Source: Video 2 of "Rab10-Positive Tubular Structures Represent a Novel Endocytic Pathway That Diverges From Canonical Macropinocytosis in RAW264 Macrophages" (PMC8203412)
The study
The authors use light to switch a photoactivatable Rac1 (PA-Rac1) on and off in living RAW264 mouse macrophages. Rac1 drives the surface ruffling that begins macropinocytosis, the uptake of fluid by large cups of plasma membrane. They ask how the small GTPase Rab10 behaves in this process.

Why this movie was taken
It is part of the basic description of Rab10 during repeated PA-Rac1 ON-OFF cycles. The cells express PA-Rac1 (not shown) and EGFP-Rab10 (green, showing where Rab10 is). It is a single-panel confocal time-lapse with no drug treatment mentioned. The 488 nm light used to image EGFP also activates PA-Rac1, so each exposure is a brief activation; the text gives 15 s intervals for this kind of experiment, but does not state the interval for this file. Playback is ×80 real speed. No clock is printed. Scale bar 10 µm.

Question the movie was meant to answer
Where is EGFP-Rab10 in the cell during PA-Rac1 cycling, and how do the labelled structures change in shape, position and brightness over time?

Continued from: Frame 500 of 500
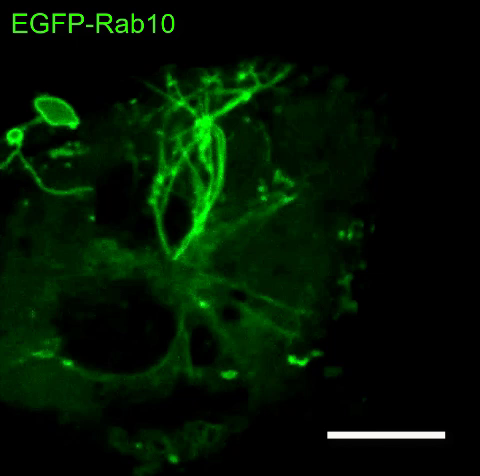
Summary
Active Rac1 drives ruffles that curve into cups; Rab10 cycles between the cytosol and selected membranes. At frame 1 EGFP-Rab10 already marked cytosol, rings and tubule-like profiles. Peripheral rings then repeatedly gained Rab10, and many later fed tubules running inward, probably pulled along microtubules. The first traced ring extended a tubule from about frame 42, reached a 16 µm total span by frame 102 and was absorbed by frame 157. Other compartments instead lost Rab10 at constant size: a vacuole nearly 3 µm wide (fading to frame 127) and the lower-edge ring (frames 122–157), which later reloaded. A second wave loaded from frame 170. One 2 µm ring, linked to the network by a thin stalk from frame 282, stayed round until about frame 362, then fed a thick tubule. A 5 µm upper vacuole loaded by frame 282, fed a tubule by frame 317 and became a lattice by frame 447. A probable focal shift dimmed everything around frames 402–407. By frame 500 bundles converged near the upper nucleus-like oval.

The interval is not given. The file holds about 100 distinct images, each repeated for five frames, so if exposures were 15 s apart the movie spans about 25 minutes.

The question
The movie answers this partly. It clearly shows Rab10 in a diffuse cytosolic pool, on the rims of selected cup- or vacuole-like compartments, and on long tubules reaching the perinuclear region (frames 1, 157, 282, 500). Rims brighten, often without growing, then commonly shrink, flatten or crumple as tubules extend (frames 42–157, 170–387, 282–447); a few simply fade and one fades and recovers (frames 122–247). Tubules lengthen inward, branch, bundle, occasionally grow outward, and fade. Some dark vacuoles never visibly load.

Without a membrane or fluid marker, open cups cannot be separated from sealed macropinosomes. Without marked ON and OFF phases or a Rac1-off control, no step can be assigned to Rac1 state. Focal shifts limit brightness readings.

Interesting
1. Rab10 loading and full tubulation appear separable. The 2 µm ring stayed round for over 100 frames after strong loading, even while a thin stalk joined it to the network (frames 282–357), then extended a thick tubule and shrank within about 20 frames (362–382). Motor engagement or an effector might be the trigger. Moderate confidence. Test by imaging Rab10 with candidate motors and effectors, and by using Rab10 GTP- or GDP-locked mutants.

2. Whole compartments turn into tubules (frames 42–157, 435–447), so their fluid must leave, either through an unsealed cup or by ion-driven water efflux. In other macrophages, closed macropinosomes shrink by sodium and chloride exit, and this shrinkage precedes tubulation [PMC9203271]. Conversion: fairly confident; route: unknown. Test with pulsed fluorescent dextran, an impermeant membrane dye applied late to reveal openings, and ion-channel inhibitors.

3. Tubules from separate sources converge beside the nucleus-like ovals, sometimes bending or slowing there (frames 402, 477–500), suggesting a shared microtubule-organising region. Companion movies from the same study support this: Rab10 tubules run along labelled microtubules that converge near the nucleus, and with nocodazole Rab10 compartments clump near the margin with only short processes. Convergence: fairly confident; which motor, and fusion: guesses. Test with centrosome and DNA labels, dynein or kinesin inhibition, and photobleaching across junctions, supported by electron microscopy to check membrane continuity.

